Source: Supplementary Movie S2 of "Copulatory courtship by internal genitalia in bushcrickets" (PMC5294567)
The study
The authors use synchrotron in vivo X-ray cineradiography to see inside mating pairs of the bushcricket Metrioptera roeselii and ask what the male's titillators (a pair of sclerotized genital appendages, normally hidden) do during mating.

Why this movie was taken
It covers spermatophore transfer; another movie covers copulation. The spermatophore consists of the sperm-containing ampulla and a large proteinaceous spermatophylax. Other structures of interest are the male's claw-like cerci and styli, and the female's ovipositor and flap-like genital fold, which covers her genital chamber. One living, unmanipulated virgin couple, paired at 9-12 days old, was immobilised with tape and glue after copulation began. Single greyscale projection view, no dye or marker: overlapping tissues are superimposed, and darker means more X-ray absorption. In the related copulation figure the male is on the left and the female on the right; this is not stated for this movie. Recorded at 25 fps, 3.06 µm pixels; scale bar 0.5 mm. No clock; many frames are repeats, so elapsed time is uncertain.

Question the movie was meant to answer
How do the male and female genital structures and the spermatophore move relative to one another during spermatophore transfer?

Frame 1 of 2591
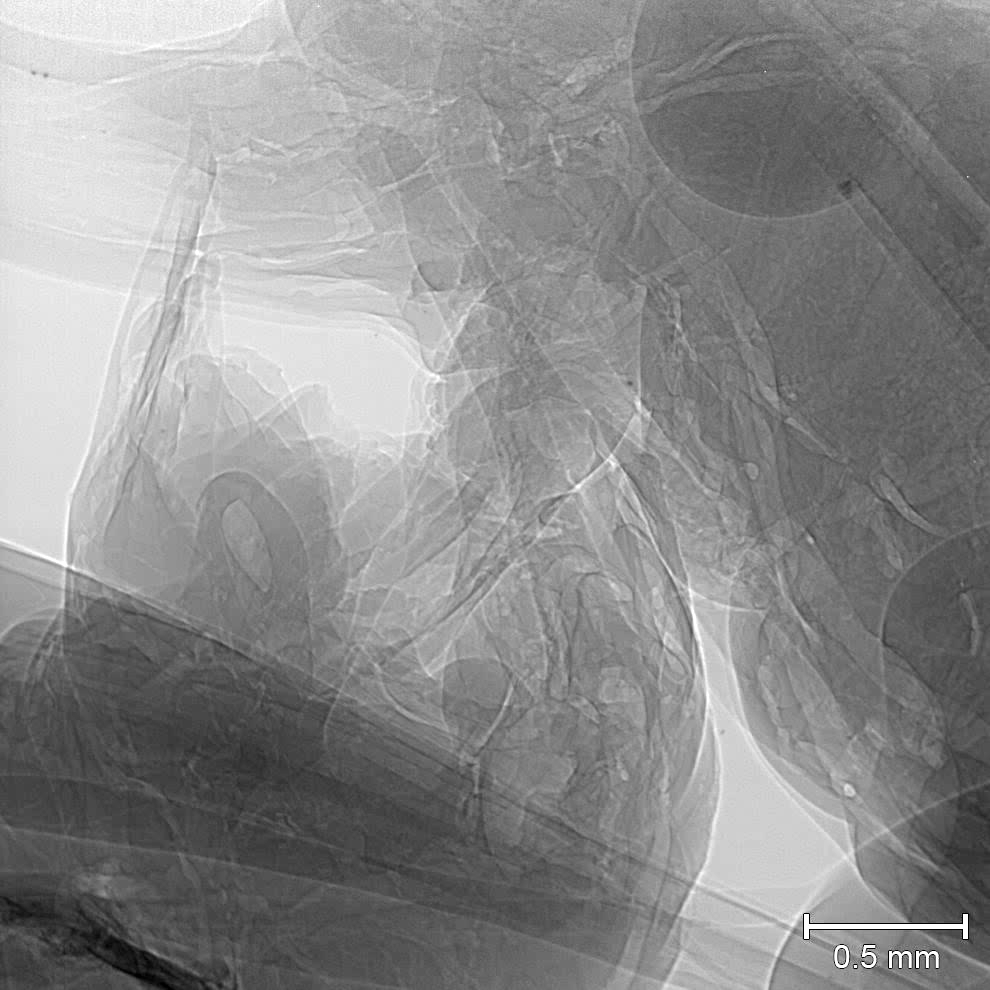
A mating pair of bushcrickets is joined at the abdominal tips, where the male must move a spermatophore from his genital tract to the female. Normally his claw-like cerci hold her while his soft phallic lobes evert, carrying the sclerotized titillators against or into her genital chamber beneath the genital fold. The sperm-containing ampulla is then lodged at her opening, and the proteinaceous spermatophylax, which she later eats, is expelled with it. Muscle contraction and haemolymph pressure probably drive much of this movement. The film asks how titillators, genital fold and spermatophore move relative to one another during the handover.

At this moment the partners are in close contact: a wedge of air separates two rounded, cuticle-bound bodies and closes where their folded tissues meet and overlap. If the orientation matches the related figure, the male lies left and the female right; the large, smooth, dense bodies on the right, nearly 1 mm across, would fit mature eggs in her abdomen. Pale branching tubes are probably air-filled tracheae. The superimposed folds in the contact zone hide any certain titillator outline, and no spermatophore can be distinguished in the open gap, so transfer may not have reached it yet. One still image cannot show whether anything is contracting.

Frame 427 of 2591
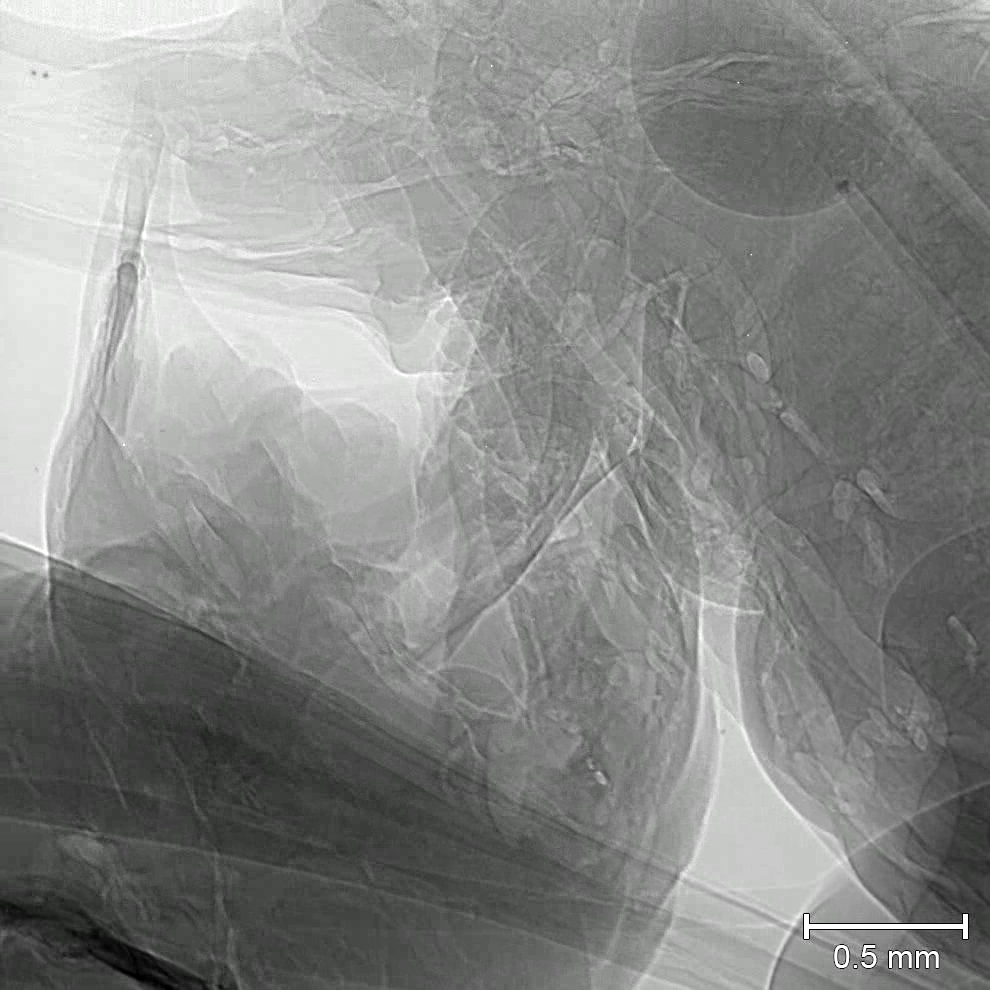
The male is working his genital tissue rhythmically against a female whose presumed eggs hold their positions: his lobes swell into the air space, pause and sink back about every 20 frames, or 0.8 s if the live stretches run at the recorded 25 fps. The authors' outlines near frame 70 show where the partners meet. His paired titillators, each roughly 0.5-0.6 mm long, slant up at about 40 degrees and their tips reach the near edge of the female's genital fold. In this species titillators are known to tap rhythmically on that fold (PMC7069301), but without the outlines I cannot follow the tapping itself. Probably haemolymph pressure everts the lobes and muscle retracts them.

The slender, dense rod in the contact zone follows the fold's outlined lower border, so it is probably fold cuticle seen edge-on. It rises and returns by roughly 0.15 mm with the larger strokes, so his pumping moves her fold.

Beyond the cycling, the lobes now fill more of the air space as rounded bulges, and strokes from about frame 406 lift his body wall much farther than before. The thick-walled hollow structure beneath them no longer shows as an open ring, so it has probably been compressed or turned. No ampulla is distinguishable, so transfer is not yet shown.

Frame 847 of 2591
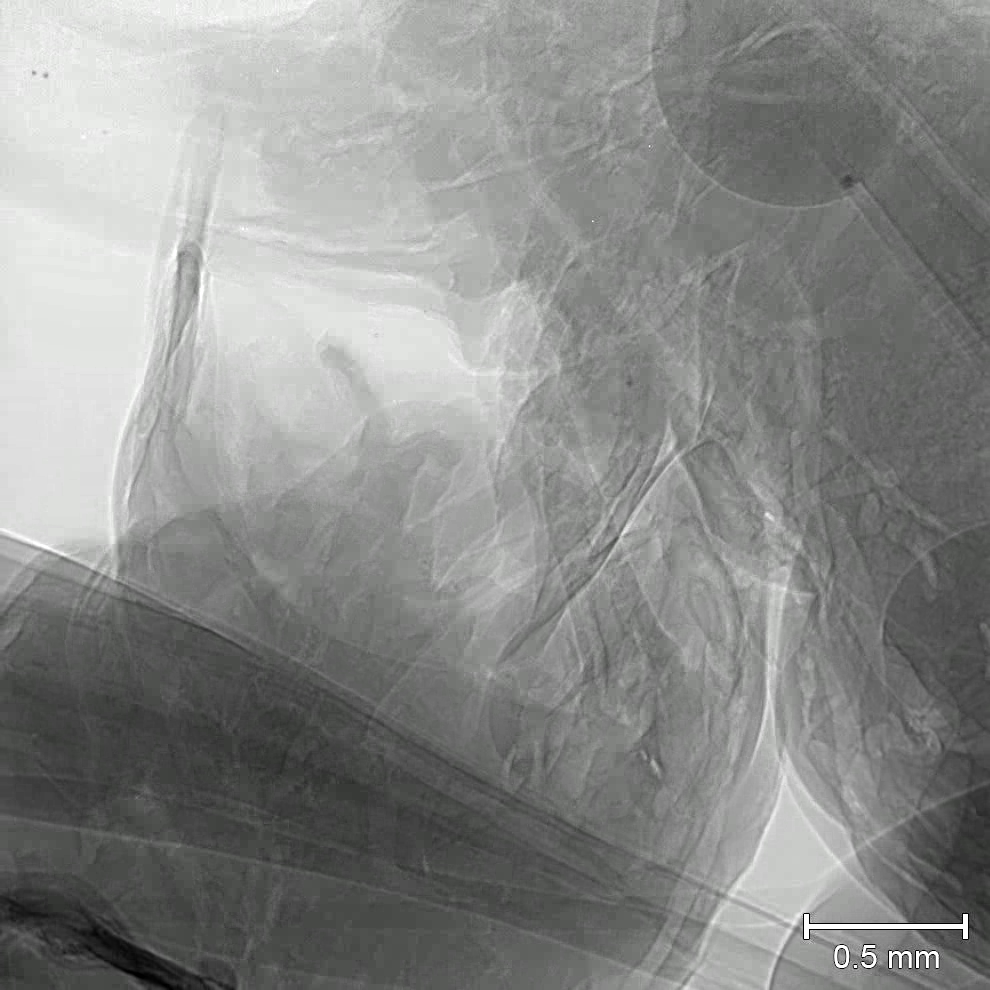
The male has pressed closer and everted more tissue. After a bout of very large strokes that ended near frame 520, the abdomen tip at the contact settles about 0.15-0.2 mm nearer the female by about frame 600 and stays there, narrowing the air gap, while her egg-like bodies shift less than 0.1 mm. Strokes now come about every 20-25 frames.

A new structure comes out with the lobes. From about frame 600 a dense, hook-shaped band appears within a pale, rounded body between his lobes and the female's fold, and by about frame 800 a dense, finger-like process about 0.3 mm long, rough at its tip, stands free beside it. In each cycle both rise quickly by about 0.2 mm, are held up, then sink, while a broad, dense dome swells beneath them. This sequence fits haemolymph pressure everting the phallic lobes, with muscles then withdrawing them.

The pale body lies where an emerging ampulla would, but an inflated phallic lobe would look similar. The free process is shorter than the outlined titillators and stands away from the fold, so it is more likely a stylus or part of the everted phallus or spermatophore than a titillator. The dense line at the contact still looks like the fold's lower border. Handover is not shown.

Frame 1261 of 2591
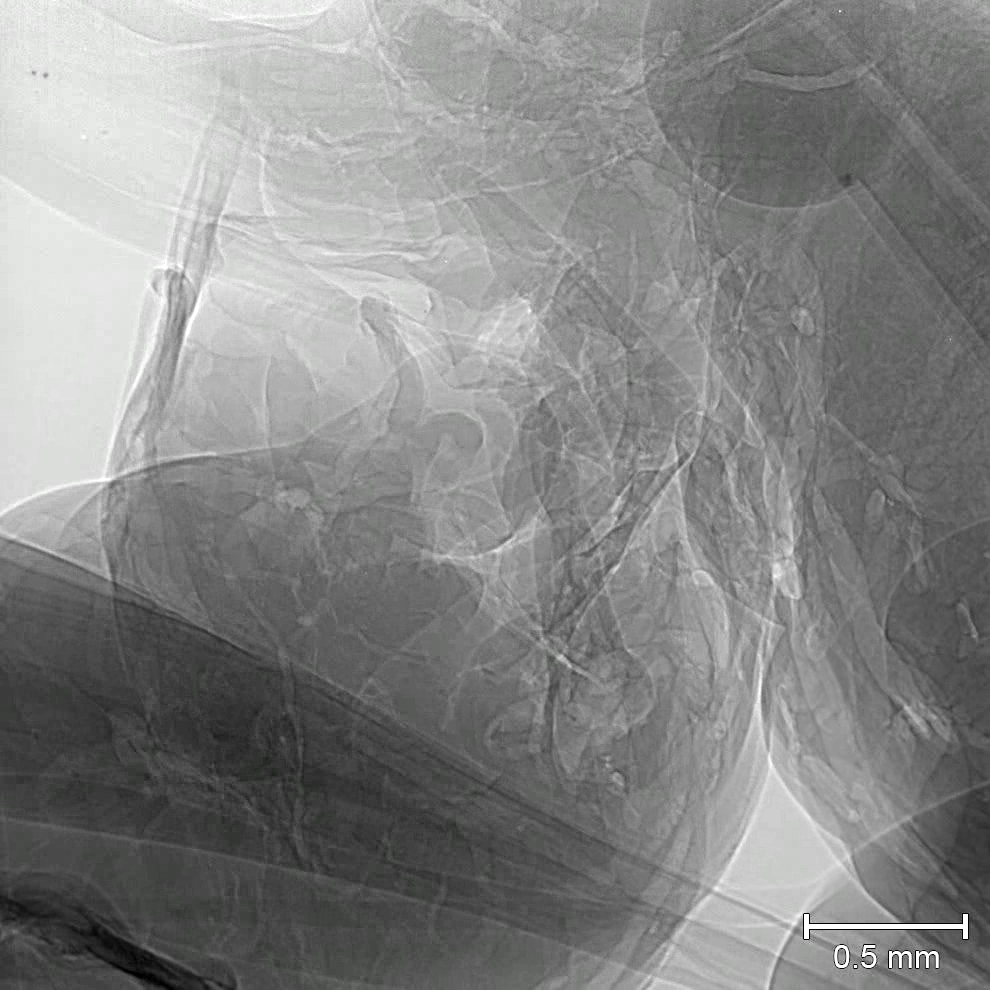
The male is now pushing the ampulla out against the female, still with one pumping stroke about every 25 frames. The authors' outlines near frame 1050 name the pale, rounded body beside his lobes as the ampulla, about 0.6 mm wide, which includes the hook-shaped band. The titillators lie beneath and across it, tips pointing at the female's genital fold. They are tilted up at only about 30 degrees, against about 40 degrees when first outlined, which fits their being pressed down toward the fold, although the stroke phase may not be identical. The sperm package therefore sits on the titillators rather than beyond them, and nothing shows it attached yet.

The dense dome behind the ampulla has a smooth edge, and a dense, rounded mass below fills tissue that previously showed pale folds. Fine pale branches, probably tracheae, cross this region, so it is more likely swollen male tissue than spermatophore. The thin bright line above it follows the underside of the ampulla. The dense fold at the contact zone now bends steeply at its lower end, perhaps under this pressure.

The rough-tipped process still rises and falls by about 0.2 mm with the hook and keeps its curved shape. It lies outside the outlined titillators, so it is another structure, perhaps a stylus or a phallic part. The female's presumed eggs stay put.

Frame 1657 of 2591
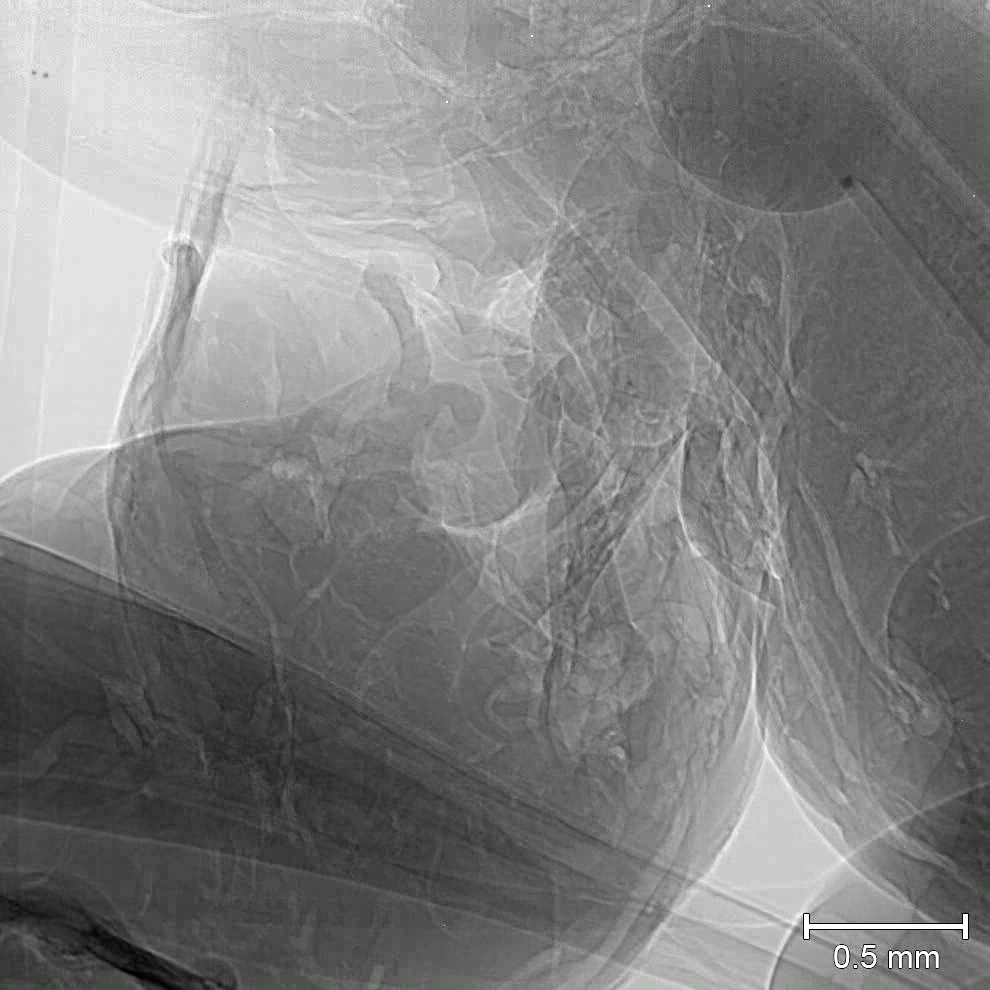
The male keeps pumping about once every 25 frames, and his lobes creep outward. Around frame 1316 the top of the dense dome steps higher, and by now its raised position is about 0.06 mm beyond where it stood before, so the strokes repeat in timing but gain a little ground. The dome still drops quickly and then rises to a long hold, consistent with pressure holding the lobes out between brief withdrawals.

The ampulla remains with the male, resting on his titillators. The authors' outlines near frame 1420, set on a raised stroke, show it rounded, with its leading edge about 0.1 mm nearer the female's fold than in the earlier outline. The titillators lie flatter beneath it, at roughly 10-20 degrees, their tips at the fold. That fits titillators pushed down as the ampulla comes over them, although the two outlines show different stroke phases. The curved process and the hook within the ampulla ride together by about 0.15-0.2 mm and lie outside the titillators.

The female's tissue follows each stroke: folds on her side travel about 0.08 mm, half as far as the ampulla, while the edge of her presumed egg barely moves. The locking to every stroke suggests that his movement carries her fold, though active help is not excluded. Attachment at her opening is not yet visible.

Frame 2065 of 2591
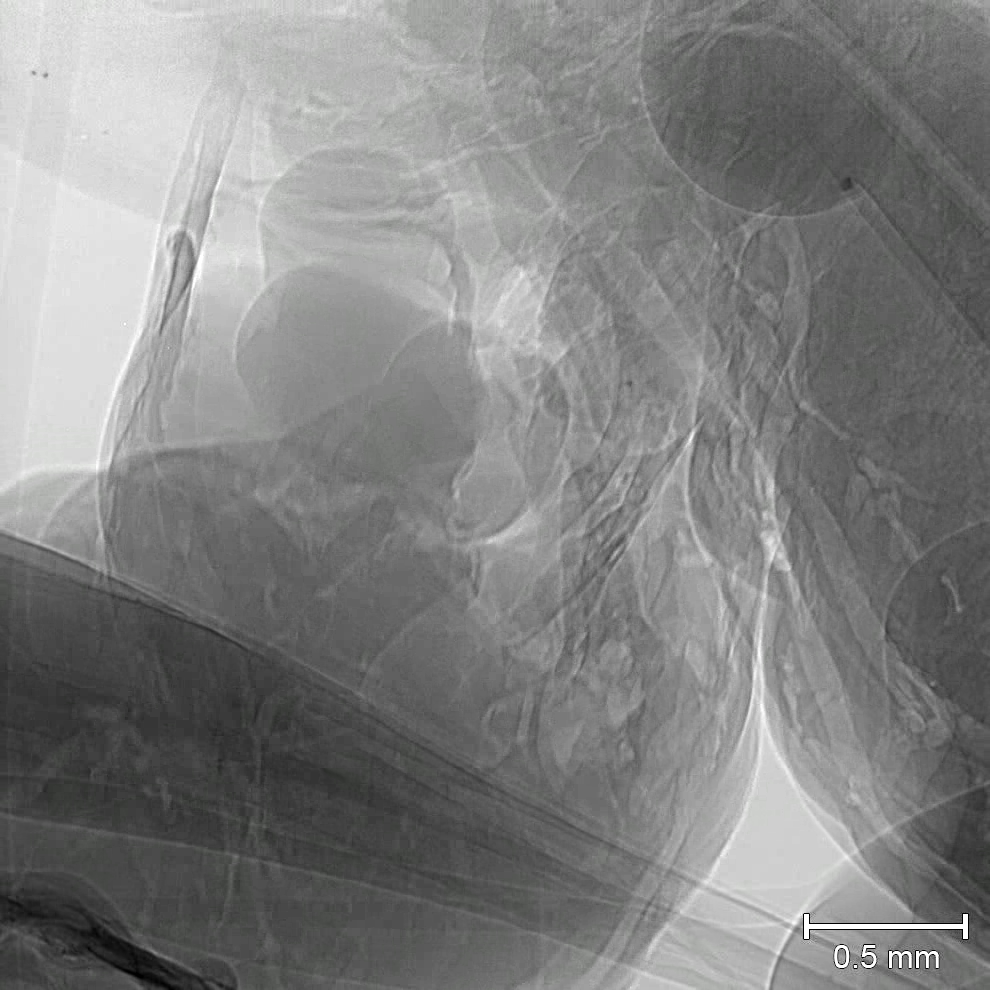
The male has begun to pump out a second, much larger part of the spermatophore, probably the spermatophylax. From about frame 1920 a smooth, evenly dense bulge swells beside the ampulla and stays between strokes; it is now about 0.7 mm across and fills air that was clear before. During the latest, unusually long stroke a second, paler rounded outline rises above it. The growing body is not the ampulla: the pale, rounded ampulla with its hook-shaped band remains separate beside it, on the side facing the female's fold. A hydraulically inflated lobe remains possible for the paler outline, but persistent growth across strokes fits secreted material.

His pumping slows as this comes out: strokes are about 25 frames apart until roughly frame 1850, then about 35, and the latest lasts about 60, or 2.4 s at 25 fps. He probably holds pressure longer to move a bulkier load.

The curved process is pushed aside toward the female as the mass swells and now lies along its female-facing edge; it appears to be displaced rather than guiding. The lower edge of the ampulla still rests where the titillators were last outlined, beneath it at the fold, so the sperm package is probably kept against her while the rest follows. The female's presumed eggs stay put, and attachment itself cannot be seen.

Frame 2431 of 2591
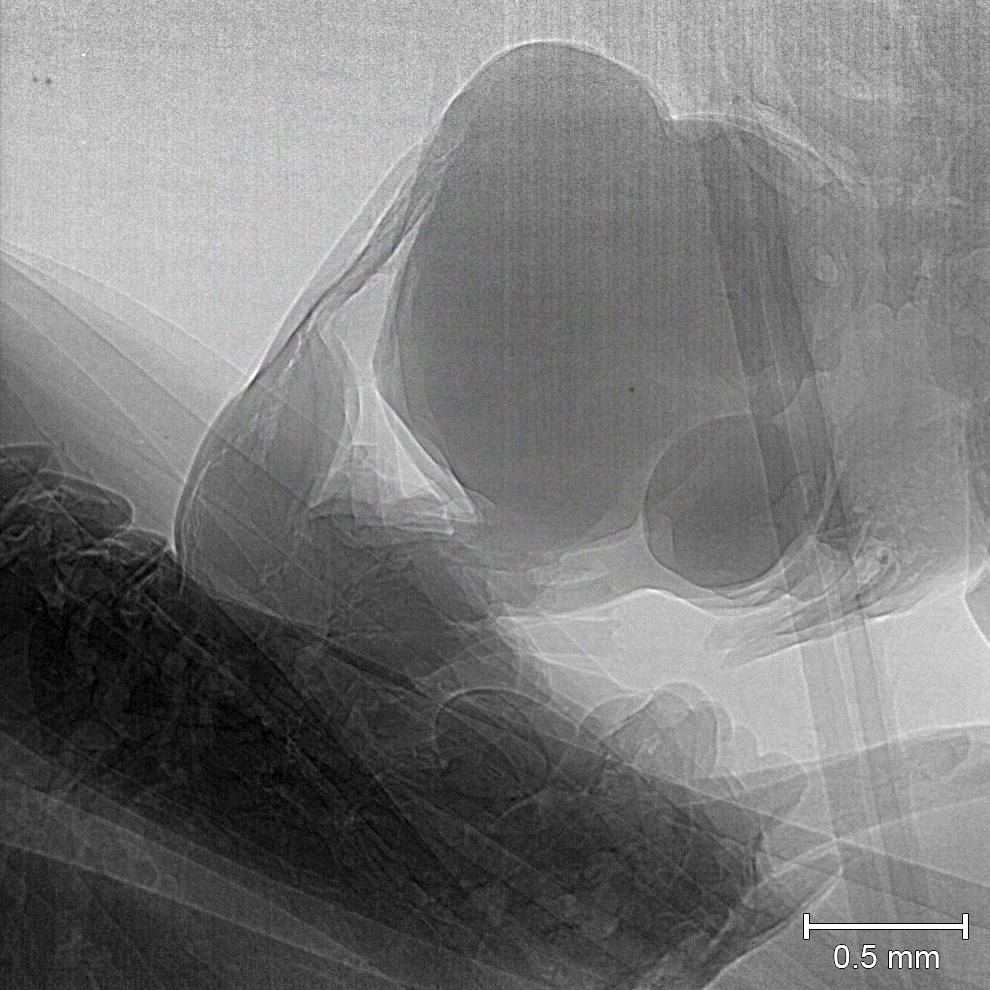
The male finishes pumping out the spermatophylax, and after a cut in the film the spermatophore lies between the separating partners. Over a few more strokes, spaced about 45 and then 30 frames apart, the dense body widens to about 0.85 mm and the paler dome above it rises by about 0.2 mm and widens from 0.65 to 0.85 mm. The film then holds one image in which the authors' outlines name both as spermatophylax, together about 1.4 mm long. The ampulla, about 0.6 mm wide, lies between the spermatophylax and the female's genital fold, overlapping that fold and resting on the titillators, whose tips also reach it. The sperm package has thus been kept against her while the gift was added behind it.

In the new view the smooth, notched body, about 1.4 mm or more across, is therefore probably the spermatophylax. The rounder, darker body about 0.6 mm wide at its lower edge, beside ragged tissue on the female's side, fits the ampulla lodged at her fold. The dissolve hides the attachment and its speed.

Open air beneath suggests that the male is withdrawing, while a taut sheet of tissue still joins him to the large mass. This is probably stretched phallic membrane or adhering secretion.

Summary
The male pumps his soft genital lobes against the female, probably with haemolymph pressure and muscle, and expels the spermatophore in two stages. Strokes begin at about frame 116, roughly 20 frames apart, with a bout of very large strokes at about 406-520. The abdomen tip at the contact then settles 0.15-0.2 mm nearer the female. From about frame 600 a pale, rounded body emerges beside his lobes; the authors' outlines near 1050 and 1420 name it the ampulla, resting on the titillators. Raised strokes creep outward from about 720 onward. From about 1920 a dense body swells beside the ampulla, joined near 2060 by a paler dome; outlines near 2290 name both as spermatophylax. After a dissolve, the final still shows the male withdrawing, a spermatophylax about 1.5 mm across, and the ampulla beside the female's genital fold. Frames 1-111, 996-1101, 1361-1461, 2201-2406 and from 2436 onward are held images, not pauses by the animals, so total elapsed time is unknown.

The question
The movie answers this in good part. The titillators start slanted up at about 40 degrees with their tips at the near edge of the fold, and lie at about 30 degrees near 1050 and 10-20 degrees near 1420 and 2290, below the ampulla and against the fold. The authors' caption reads this as titillators pushed down on the fold during ampulla ejection, with the ampullae sliding over them and being attached at the genital opening while the spermatophylax is pumped out. The outlines fit that order, though they are few and differ in stroke phase. Her fold follows each stroke by about 0.08 mm near frame 1650, half the ampulla's travel, while her presumed eggs barely move. In the final still the titillators are free, about 0.2 mm short of the fold, and the ampulla touches it. The dissolve hides the attachment itself. The free curved process is not an outlined titillator and remains unidentified.

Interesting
First, pumping slows with load: spacing grows from about 20 frames to 25, then 35, reaches about 60 as the spermatophylax bulges out near 2010-2070, and returns to about 30 by 2175. At 25 fps this is 0.8 to 2.4 s. The male may hold pressure longer to move a larger mass. I am confident of the pattern in the film; haemolymph pressure or muscle recordings would test the cause.

Second, the ampulla lies on the titillators for much of the transfer, so they may act as a ramp or hold the fold open while it passes. Other work credits them with stimulating females and supporting spermatophore transfer in this species (PMC7069301). My confidence in a ramp is moderate. X-ray films of males with shortened titillators would show whether the ampulla goes astray.

Third, a taut sheet joins the male's abdomen to the spermatophylax in the final view. It could be stretched phallic membrane or adhesive secretion. I am fairly sure of the connection, unsure of its nature. Freezing pairs at this stage for micro-CT and histology would distinguish cuticle from secretion.

